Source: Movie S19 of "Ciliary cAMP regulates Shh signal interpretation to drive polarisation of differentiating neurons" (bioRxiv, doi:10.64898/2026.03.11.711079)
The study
The authors film newborn neurons in slices of chick embryo spinal cord, and test how Shh signalling through the primary cilium, including ciliary cAMP, relates to the actin cytoskeleton and axon formation.

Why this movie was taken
It is the treated case in a chromophore-assisted light inactivation (CALI) experiment; controls are in other movies. The neuron, electroporated with Neurogenin-2 to promote differentiation, expresses Arl13b-SuperNova (magenta; a cilium membrane protein fused to a red protein that releases reactive oxygen species under green light) and F-Tractin-GFP (green; filamentous actin). Cells were chosen during axon extension and given three cycles of green light, 20 min in total. The opening 'Pre CALI' view has an inset enlarging the boxed region, with the magenta signal outlined. Later frames have two panels: green on the left and a colour-coded intensity view on the right, apparently of the same F-Tractin signal (not labelled). F-Tractin was imaged every 5 min for up to about 16 h; the clock appears to be h:min. No scale bar is visible in the frames supplied.

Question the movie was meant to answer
Do F-actin distribution and the shape of the neuron and its axon change after light inactivation aimed at the primary cilium, and if so how and when?

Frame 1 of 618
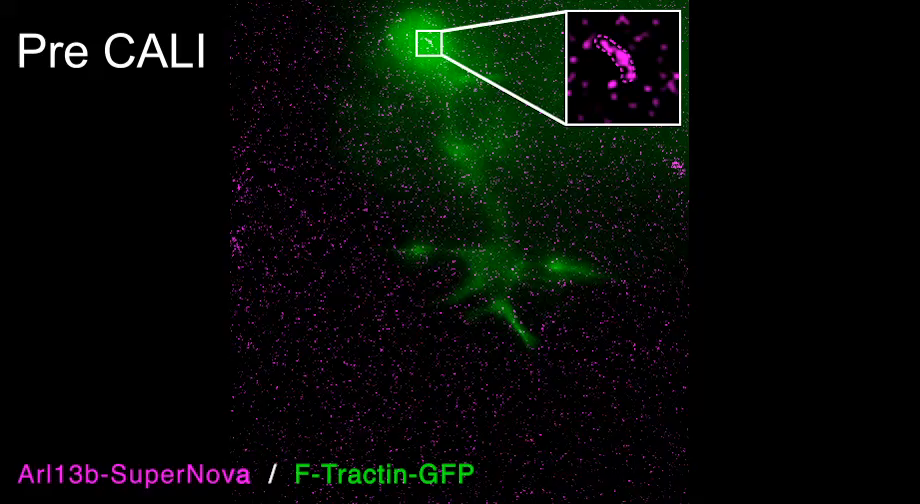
The system is a newborn spinal cord neuron building its axon, with its signalling antenna at one end and its main actin machinery at the other. The rounded cell body gives rise to a slender axon with a swelling along it, ending in a broad growth cone that has sent out several finger-like or branch-like protrusions in different directions. F-Tractin-GFP reports filamentous actin, and its signal is strong in the soma, weaker along the shaft, and concentrated again in some growth cone protrusions. This fits a cell caught while extending and exploring, though one frame cannot show movement. Some of the soma's brightness may simply reflect its thickness.

A short, elongated Arl13b-SuperNova signal over the soma marks the probable primary cilium. Similar specks are scattered everywhere, so its shape and position identify it better than its brightness.

In other work, cilia concentrate Shh pathway components and maintain their own cAMP pool, and growth cones advance by polymerising actin at the front while pulling it rearward. Green light should make SuperNova release short-lived reactive oxygen species, damaging proteins close to Arl13b. The experiment therefore asks whether a disturbance at the soma changes actin and shape in the distant axon. This is the pre-treatment baseline.

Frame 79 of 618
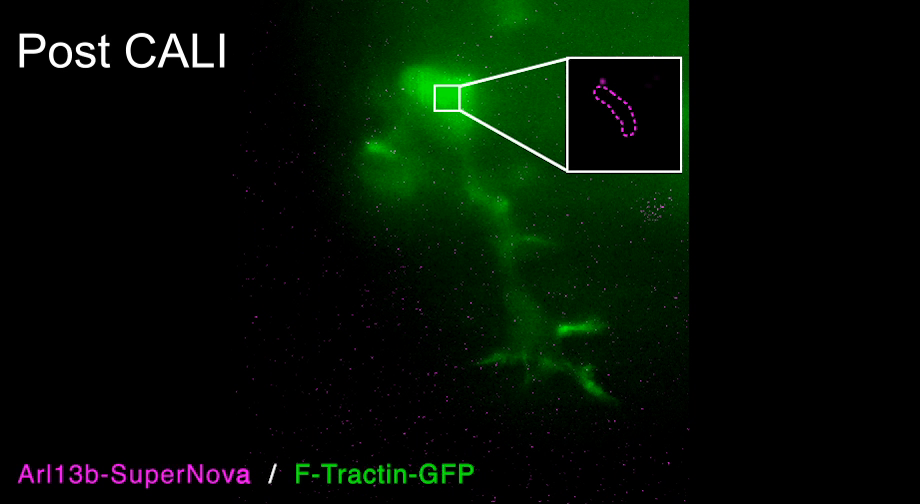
The neuron comes through the light treatment with its axon and actin-rich growth cone intact, while the Arl13b-SuperNova signal has disappeared from the outlined cilium. SuperNova bleaches as it generates reactive oxygen species, so this loss fits chromophore activation. It does not show that the cilium is gone or which proteins were damaged, especially as background specks also fell sharply, suggesting changed noise or display settings.

The growth cone has remodelled: its broad, splayed form is now narrower, with protrusions redistributed and F-Tractin concentrated in those at its leading end. A thin side protrusion extends from the shaft. Relative to the soma, the tip appears displaced sideways and perhaps slightly farther away, though focus and field position have shifted. Ordinary growth cone exploration during the treatment could explain this, so it cannot yet be attributed to the cilium. Actin at the distant tip has clearly not collapsed. The rounded F-Tractin signal now beside the soma may be a neighbouring cell.

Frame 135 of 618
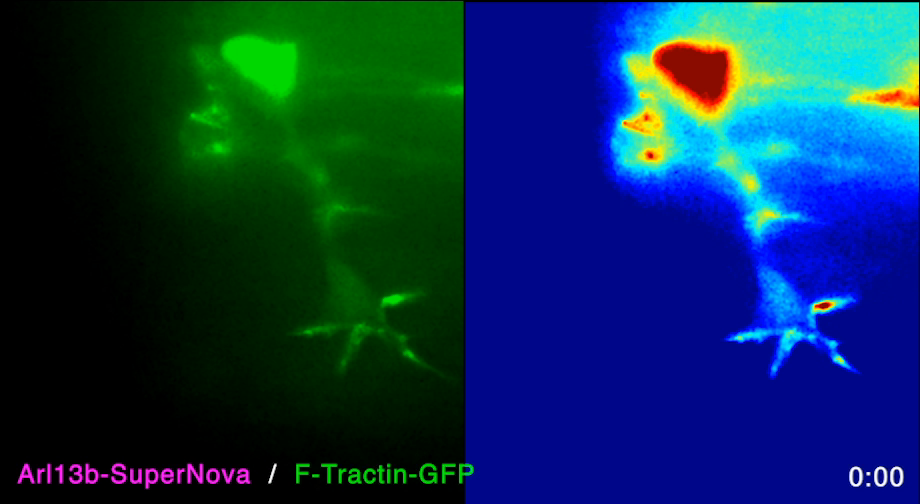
The neuron enters the time-lapse with its axon still attached and its growth cone still actively shaped, so light treatment has caused no obvious immediate actin collapse. A broad, F-Tractin-poor base, seen more clearly now, fans into several slender, F-Tractin-rich protrusions that are probably filopodia built on bundled actin. Most keep the arrangement seen just after treatment. The central one, previously a stub, looks longer, which could mean filament growth at its tip or simply sharper focus. The axon is about the same length, and the side protrusion on its shaft persists.

Filamentous actin is unevenly distributed at this starting point: the intensity view peaks in the soma and in one growth cone protrusion, while the shaft is much lower apart from local patches. The stronger soma signal cannot be read as an actin increase, because the display has changed and the soma saturates it. Any slower effect of disturbing the cilium must be judged against this distribution.

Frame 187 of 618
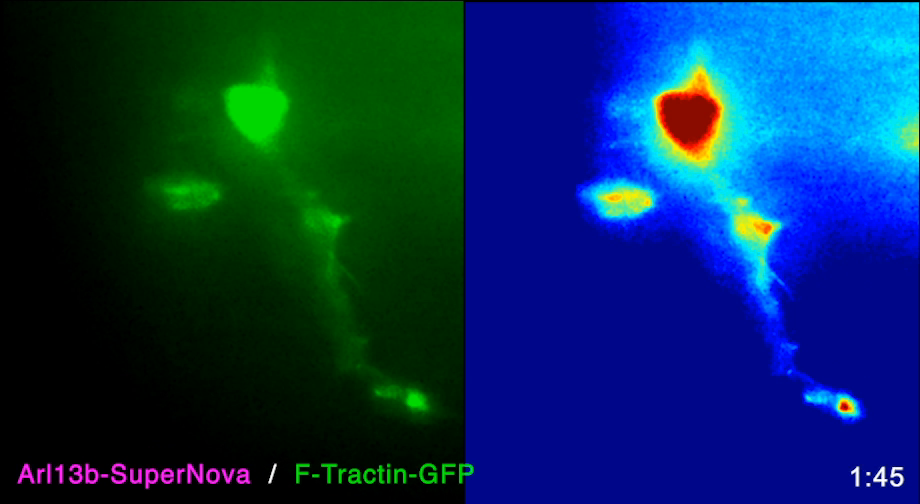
The neuron reshapes its splayed growth cone into a slim axon end, with little net gain in reach. By 0:30 the broad base has narrowed and most filopodia-like protrusions have gone, while the leading one, F-actin-rich since 0:10, becomes the new tip. By 1:30–1:45 that tip carries a compact F-Tractin-rich spot. Distal F-actin sits about as far from the soma as at the start, after a small gain around 0:20–0:30, so this is neither collapse nor clear elongation. Probably the network that spread the growth cone has been dismantled or bundled, while shaft forms along the leading protrusion.

F-actin along the shaft is unstable. A dense patch holds one position from about 0:30 to 0:55, often with fine side protrusions; others then appear farther out at 1:00 and near the distal shaft by 1:20. This could be stepwise tipward movement or assembly at successive sites. The shaft is smoother around 1:25, and by 1:45 a swelling stands nearer the soma. A tapered process now rises from the soma opposite the axon.

The timing permits a cilium-dependent effect. However, an untreated neuron in a companion movie also loses tip F-actin within its first hour, so narrowing alone is not diagnostic.

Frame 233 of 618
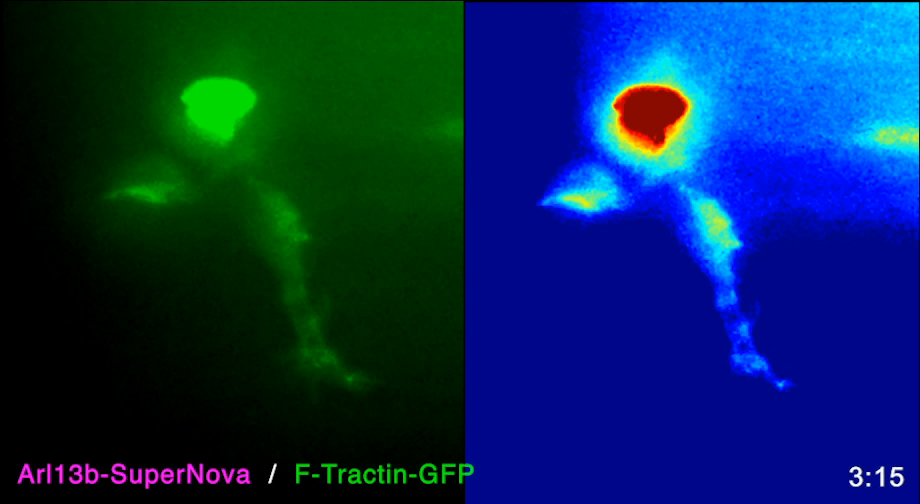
The axon tip pulls back by about a tenth and loses much of its concentrated F-actin. The F-Tractin-rich spot at the end persists to 2:00, then fades by 2:10. A small branched fan with bright points appears around 2:45, so the tip can still assemble protrusions, but by 3:15 it is slim and dim. Most of the shortening is done by 2:30. This is a stall with modest pullback rather than collapse, probably because protrusion no longer outpaces actin turnover and tension in the axon.

The swelling near the soma stays at about the same distance from it while its intense patch spreads and weakens. This argues against a travelling wave for this structure; it may be a local actin-rich widening. The soma's tapered opposite process shrinks out of view, and the cell body becomes broader.

Focus drift could contribute to the dimming. Pullback of this size is not specific to treatment: the untreated neuron in a companion movie lost about a fifth of its tip-to-soma distance over some two hours, then resumed growth. What matters is whether this axon recovers, so a cilium-dependent cause remains unproven.

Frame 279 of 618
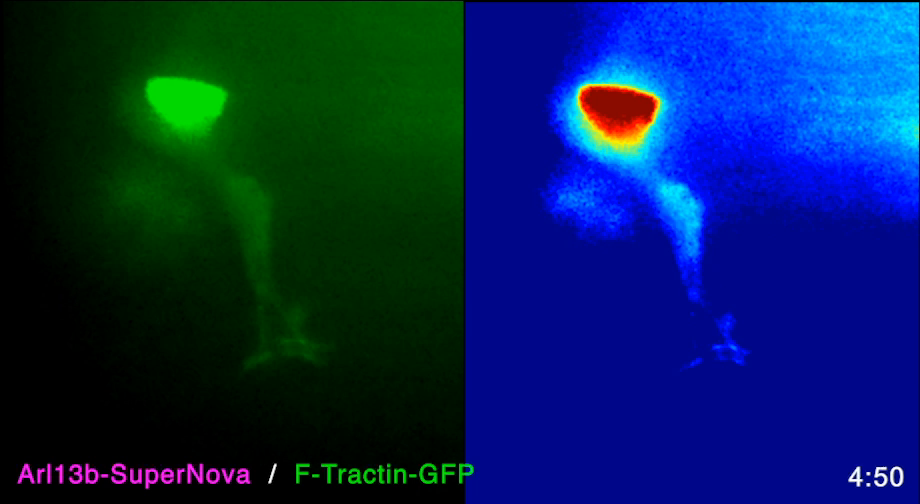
The axon remains stalled, but its tip can still rebuild actin structures. At 3:30 F-Tractin-rich protrusions burst sideways from the distal shaft and tip. By 3:50 they have given way to a smaller fan, which becomes an arc across the end, brightest again at 4:30. By 4:50 the distal axon looks forked, with two thin strands ending in short crosswise protrusions. These could be two branches, or the actin-rich edges of one flat growth cone with a faint centre.

None of this activity produces net advance: the tip ends slightly nearer the soma, while the swelling keeps its distance, so the shortening is mainly distal. Probably actin assembles in bursts, but its protrusions are not stabilised or followed by microtubules, which are not labelled here.

The swelling turns angular, then lengthens and dims. The presumed neighbouring cell also dims and blurs, so focus drift or bleaching may explain some of the axon's F-Tractin loss. Whether the cilium drives the stall remains open.

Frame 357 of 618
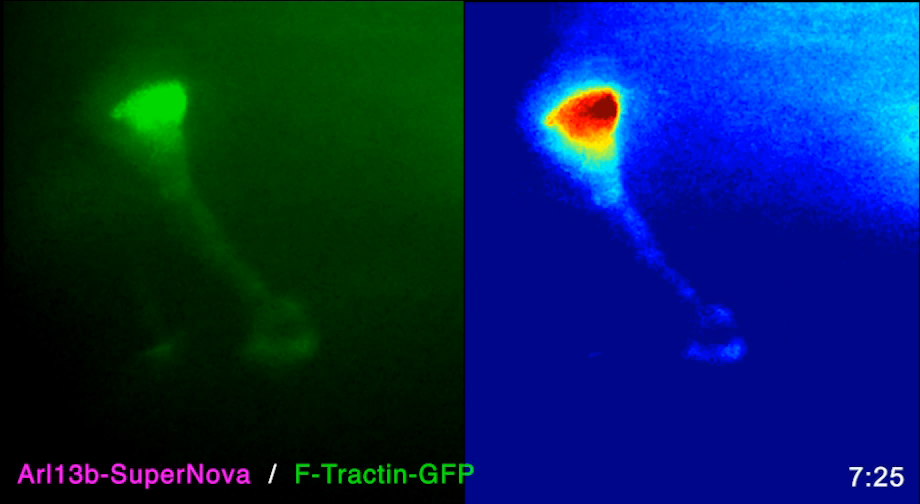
The neuron keeps its axon but makes no clear net advance, while its growth cone spreads again as one broad structure. A curved F-Tractin-rich edge forms across the tip by 5:15, brightens at one corner at 5:30, and becomes a sharp crosswise band at 6:05. It then dims and folds back, leaving a blurred loop around a faint centre at 7:25. This supports the earlier reading of one flat growth cone with an actin-rich rim over two branches. Probably the rim keeps assembling and disassembling without anchoring new axon.

A separate F-actin spot appears beside the axon at about 5:40, below the fading presumed neighbour. By about 7:00 it is farther from the soma by roughly a quarter of the axon's length and is joined to a faint trailing thread. It is probably the advancing tip of another cell's process, so growth remains possible in this tissue, though its owner and labelling are unknown.

The swelling shortens and comes closer to the soma, apart from a brief second F-actin patch farther along at 6:30. The soma turns from blunt to wedge-shaped and shifts sideways relative to the tip, slanting the axon. Cortical contraction or tension could do this, although focus may explain its dimming.

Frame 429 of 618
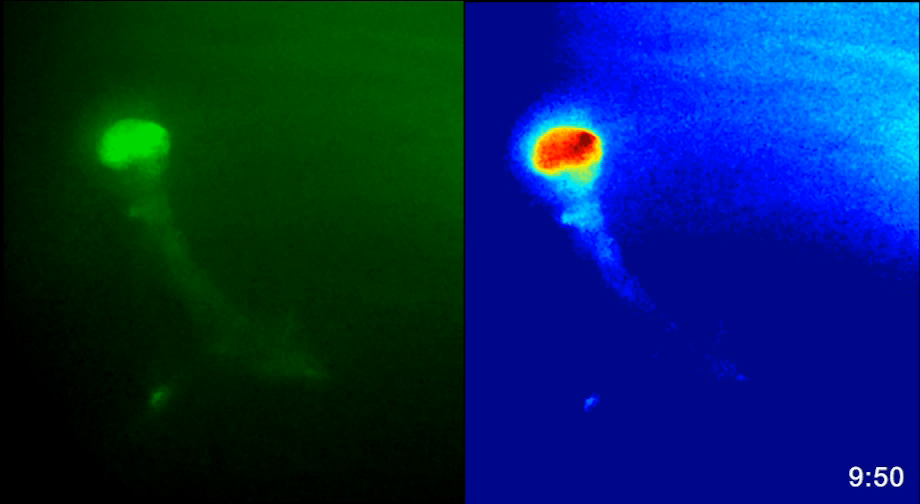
The growth cone makes its strongest F-actin burst since the stall, but again fails to turn it into clear axon growth. Its curved rim sharpens into a crosswise band at 7:50, then gives way to an intense F-Tractin spot at its far corner at 8:35–8:40. The soma is still bright then, so refocusing alone is unlikely to explain the spot. By 9:00 the spot has spread into a broad patch. It fades by 9:25, leaving a faint, wide end at 9:50. Probably filaments assembled or bundled locally, then turned over. Tip-to-soma distance changes little.

An F-actin bump at the axon base flares at about 8:30, briefly as bright as the soma, while the shaft becomes more bowed. The soma flattens and dims by 9:00–9:25, then becomes rounder and brighter, so its earlier dimming was partly reversible and not just bleaching. Changing cortical tension is possible, as is focus drift.

From about 9:20 to 9:30 a continuous thin F-actin strand joins the growth cone's base to the separate spot that has been extending alongside. This could be a short side branch or a contact between two cells' processes. By 9:50 the strand has gone and the spot stands apart, so the link lasts only minutes.

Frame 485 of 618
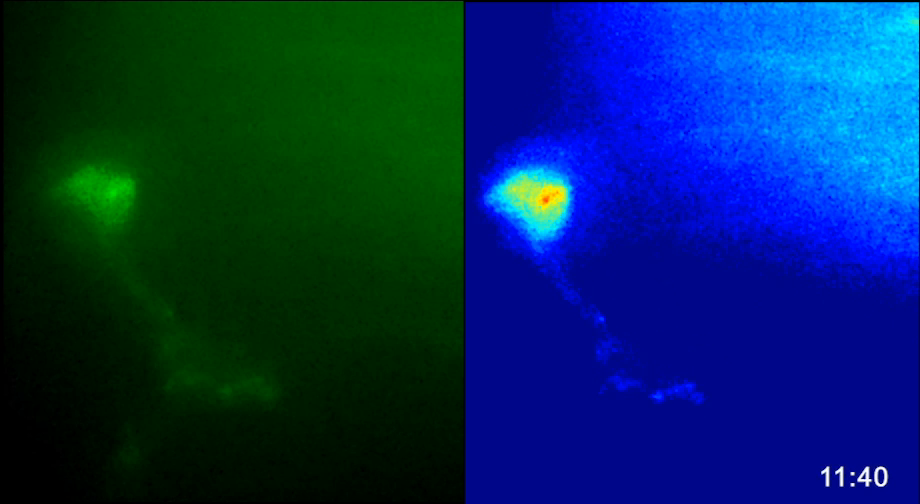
The axon shortens modestly while its growth cone keeps rebuilding F-actin, so the long stall shifts toward shortening. Tip-to-soma distance holds until about 11:00, then falls by roughly a tenth by 11:40. The hazy tissue drifts outward, and the tip drifts with it, but the soma moves about twice as far. The gap therefore seems to close mainly because the cell body advances toward a tip that stays put. Tension along the axon could pull the soma if the tip is the better-anchored end, as in the translocation of migrating neurons. Tilting in depth, or tissue moving differently at the haze's depth, could also contribute.

The growth cone condenses F-actin into one intense spot at 10:45, disperses it by 11:00, and forms only a dim, ragged crosswise band by 11:40. The assembly machinery still works, but again produces no advance.

The soma changes from a flattened cap to a dome, bulges into the axon base at 11:00, and becomes wedge-shaped with a pointed flank. Its F-Tractin peak falls as the signal spreads, probably reflecting cortical remodelling, with bleaching or focus contributing. The basal bump disappears; transient patches appear farther along the shaft, but a travelling wave cannot be established.

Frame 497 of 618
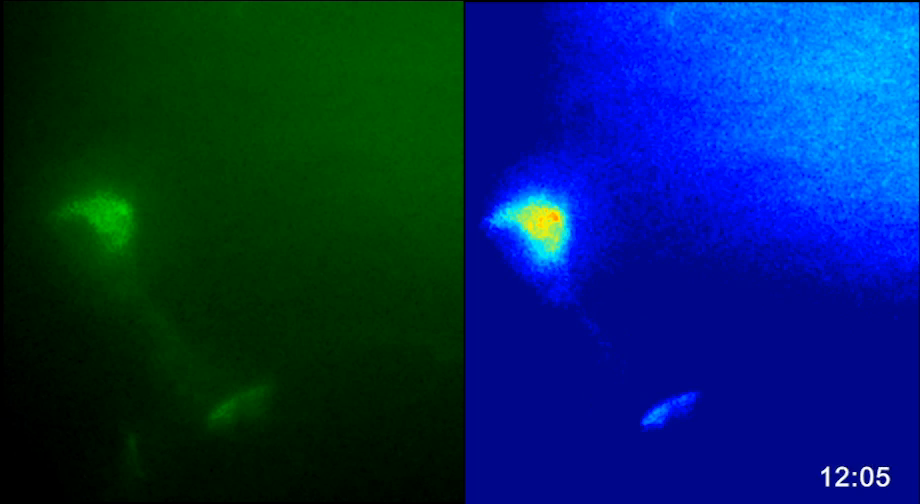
The neuron's F-actin signal brightens in turn at the growth cone, along the shaft and at the tip again, still without clear advance. F-Tractin condenses into a compact band at the tip by 11:45. By 11:50 the tip has dimmed, while the shaft has thickened and brightened as far as an angular widening. The proximal shaft weakens first at 11:55. At 12:00 two separate patches sit at the near and far corners of the growth cone, and by 12:05 one intense oblique band crosses it over a very faint shaft.

This order would fit a tipward actin wave; in other neurons such waves start at the neurite base and move to the tip, where they cause transient growth cone retraction without boosting outgrowth (PMC5741660). However, the far corner already had signal, so local reassembly or a focus change would also fit, and one sequence cannot decide. Probably turnover keeps supplying filaments that never anchor new axon.

The soma compacts at 11:50, turns squarer, then regains its pointed flank, so its cortical actin is also labile. Tip-to-soma distance falls little, if at all; retraction has not clearly accelerated.

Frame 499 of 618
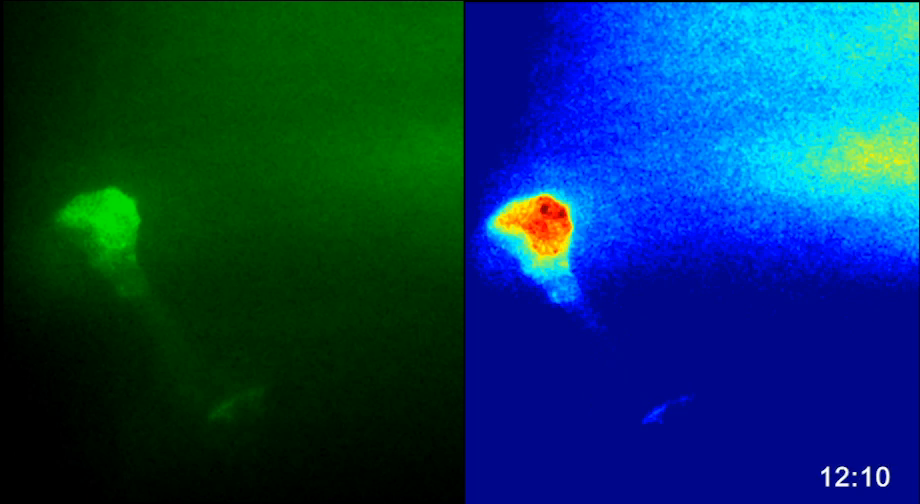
The neuron holds its shape and axon length over these five minutes, and its apparent shift of F-actin from tip to soma is probably mostly a change in focal depth. F-Tractin rises sharply across the soma, whose outline and pointed flank become crisp, while the growth cone's oblique band thins and dims in place. The surrounding tissue also brightens unevenly and the nearby F-actin speck disappears, which actin flow within one neuron would not explain. Soma and tip probably lie at different depths in the slice.

The sharper view shows the soma tapering through a stepped, F-actin-containing neck into the axon, with its densest spots at the end opposite. These could be cortical actin clusters, but whether they are new is unclear. The recovered signal shows that the soma's earlier dimming was not simply bleaching.

This weakens the tipward-wave reading of 11:45–12:05, since focus changes can produce similar brightness exchanges. There is no sign of faster retraction.

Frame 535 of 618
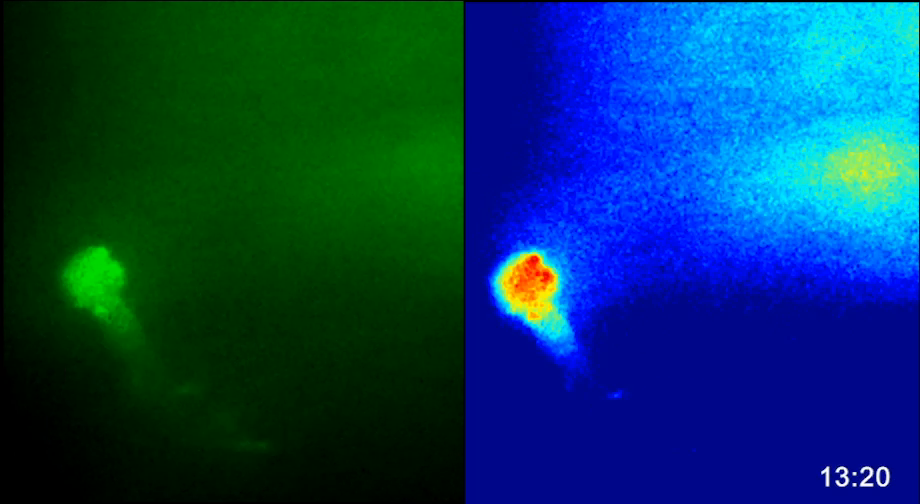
The neuron remodels its cell body while the axon stays stalled. By 12:30 the soma has lost its long pointed flank and compacted. It then alternates between a corner-studded outline, sharpest at 13:10, and a rounder one at 12:55 and 13:20. Such rapid switching probably reflects cortical actin assembling and contracting, since focus alone would not make and remove corners. Its changing brightness is less reliable evidence.

The growth cone no longer holds a broad F-actin band: it is barely visible at 12:20, regains a small bright spot by 12:45, and is a thin, faint streak by 13:20. Meanwhile F-Tractin fills more of the axon base, and a separate patch appears beside the distal shaft, probably a local burst or small side protrusion.

Soma and tip both shift in roughly the axon's direction, farther than the blurred tissue does, so tip-to-soma distance barely changes. This could be whole-cell displacement or uneven slice drift; it is neither clear elongation nor further retraction. A cilium-specific cause remains unproven.

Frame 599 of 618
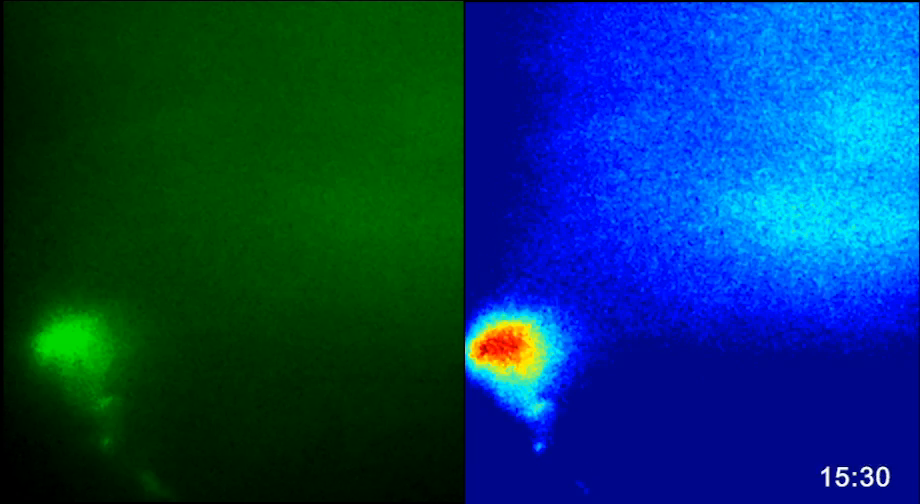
The neuron's cell body and axon tip draw closer again, so the long stall is giving way to retraction. Tip-to-soma distance falls by roughly a tenth by 15:10. The cell body moves outward about twice as far as the hazy tissue, while the tip does not draw back relative to that tissue, so the soma again seems to close the gap. Axonal tension could pull it forward, though the haze lies out of focus. From 15:15 the distal axon reaches the edge of the field, so its full length can no longer be judged.

F-actin builds at the axon base, from a small spot at 13:40 to a compact patch outshining much of the soma at 14:05. By 14:15–14:20 it stretches into a streak along the proximal axon, and it has largely faded by 14:25. The crisp patch beside a dimmer soma favours local assembly over refocusing. The tip keeps only weak spots, two at 14:45. At 15:05 a new compact spot with a fine side process appears partway along the shaft; it persists to 15:30 at varying brightness.

The soma rounds, then flattens into a wedge with a broad axon base, probably through cortical contraction, although its softened edges indicate defocus. Such late shortening makes a direct cilium effect harder to separate from declining cell health.

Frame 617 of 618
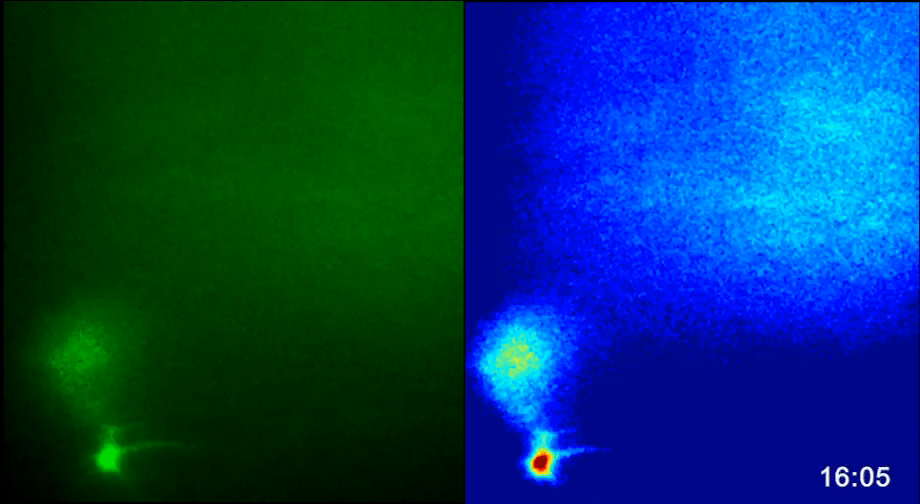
The neuron ends with its F-actin concentrated in a compact bulb on a short visible axon, which strengthens the reading of retraction. The spot on the shaft, faint again at 15:30, is as bright as the soma by 15:40 and outshines it from 15:45. A fine protrusion also projects from the axon base at 15:35–15:40, then disappears. The weaker distal structure, with a strand running to the edge of the field, closes in on the bulb by 15:50, and by 15:55 only a short tail remains. By 16:05 the bulb is the last clear structure along the axon, bearing a long, thin side protrusion, and lies about a third nearer the soma than the distal structure did at 15:30.

Probably contraction gathers the distal axon's actin into a retraction bulb; in mouse optic axons, removing myosin IIA and IIB almost abolishes such bulbs (PMC7563147). A distal thread beyond focus or the field cannot be excluded. The soma dims and blurs while the bulb stays crisp, so defocus may explain its loss. The growing bulb favours local assembly or compaction. In an earlier study, axons typically collapsed after about 3 h of continued extension following this treatment (PMC7252506), so collapse near 16 h is late, and declining cell health remains possible.

